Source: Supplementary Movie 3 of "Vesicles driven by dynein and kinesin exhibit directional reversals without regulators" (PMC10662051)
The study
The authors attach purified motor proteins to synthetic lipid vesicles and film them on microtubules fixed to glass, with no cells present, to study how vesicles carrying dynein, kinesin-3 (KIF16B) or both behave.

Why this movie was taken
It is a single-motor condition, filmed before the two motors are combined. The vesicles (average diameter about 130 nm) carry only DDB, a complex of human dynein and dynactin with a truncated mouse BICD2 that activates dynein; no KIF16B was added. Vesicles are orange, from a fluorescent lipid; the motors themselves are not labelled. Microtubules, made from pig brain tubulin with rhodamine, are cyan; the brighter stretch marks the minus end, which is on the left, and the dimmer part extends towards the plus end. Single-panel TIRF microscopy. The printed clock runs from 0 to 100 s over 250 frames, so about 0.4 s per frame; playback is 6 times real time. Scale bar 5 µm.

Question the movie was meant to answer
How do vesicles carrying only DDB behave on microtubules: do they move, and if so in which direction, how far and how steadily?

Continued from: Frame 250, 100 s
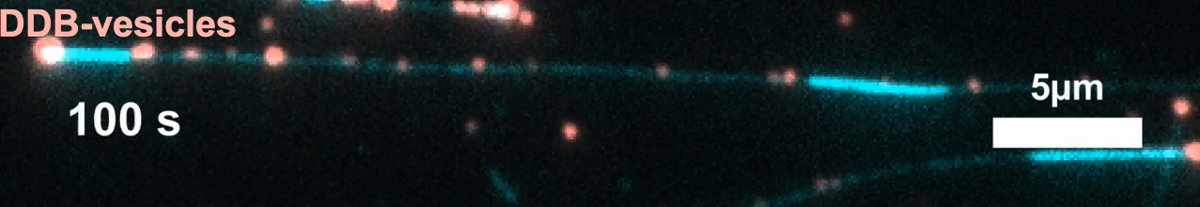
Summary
Activated dynein-dynactin complexes on each vesicle step along the microtubule toward its minus end, pulling the lipid cargo with them. From the first seconds, vesicles on the main track moved toward its bright minus-end stretch, while those on the lower microtubule moved the opposite way, toward their own bright stretch. Polarity therefore set direction, not flow. Motor teams ran at up to about 2 µm/s but also crept or halted. One vesicle covered about 16 µm at 1.6–2 µm/s without a pause (25–34 s), whereas another stayed bound at one site for about 14 s before restarting near 49 s, and a faint one at the edge of the middle bright stretch for 15–20 s (until 83 s). Unequal speeds made vesicles bunch and then separate (68–84 s). Arrivals joined the main track's tip from about 6 s to the end, although the cluster did not grow continuously. The upper-track accumulation shrank before 37 s and later regrew. Some vesicles probably landed from solution or detached mid-track. At 95–100 s, a creeping vesicle still accelerated from 0.2 to 1.7 µm/s.

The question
DDB vesicles do move, and toward minus ends. The movie answers direction clearly: opposite travel on the oppositely oriented tracks from 2 s, and tip arrivals at 6, 50 and 59–61 s. No sustained reversal was evident; backward slips of paused vesicles, 0.2–0.3 µm (10–11 s and 51–53 s), are too small to count.

Distance is answered partly. The longest clear run was about 16 µm (25–34 s), and that vesicle probably went on past two halted ones; others ran 8–10 µm. Single DDB complexes average about 5 µm (PMC4158905), so motor teams may lengthen runs, but track ends, crowding and the edge of view cut runs short, and mergers blur identities.

Steadiness varies: some runs are smooth, yet many are broken by reversible pauses. A few tracks cannot give reliable averages or pause rates.

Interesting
Vesicles halt and restart on open track (17–19, 41–50 s). Single DDB also pauses, for about 3 s at a time and about a quarter of its time, in a static bound state (PMC9545524), so motors may switch between tethered and stepping states here too, though unseen lattice defects could contribute. I am confident of the pauses, not the cause. Labelling dynein and mapping whether pauses recur at the same sites would help separate these.

Vesicles pass halted neighbours without lasting attachment (11–14, 29–36, 41–50 s), once shifting the halted one about 0.6 µm along (35 s). Flexible links and motors on several protofilaments may let a team step around obstacles, as dynein can in vitro (PMC6783262). I am fairly confident of passing, though a halted vesicle could sit beside the track or on an overlapping filament. Two-colour vesicles and single-protofilament tracks or engineered roadblocks would test this.

Minus ends retain vesicles, but accumulations can shrink (before 37 s, 84–95 s). Single DDB complexes can also be retained at minus ends (PMC4158905); crowding or glass adhesion may add to retention, and bleaching could mimic some loss. My confidence is moderate. Measuring dwell times at low vesicle density, with varied motor number and a bleaching control, would test it.

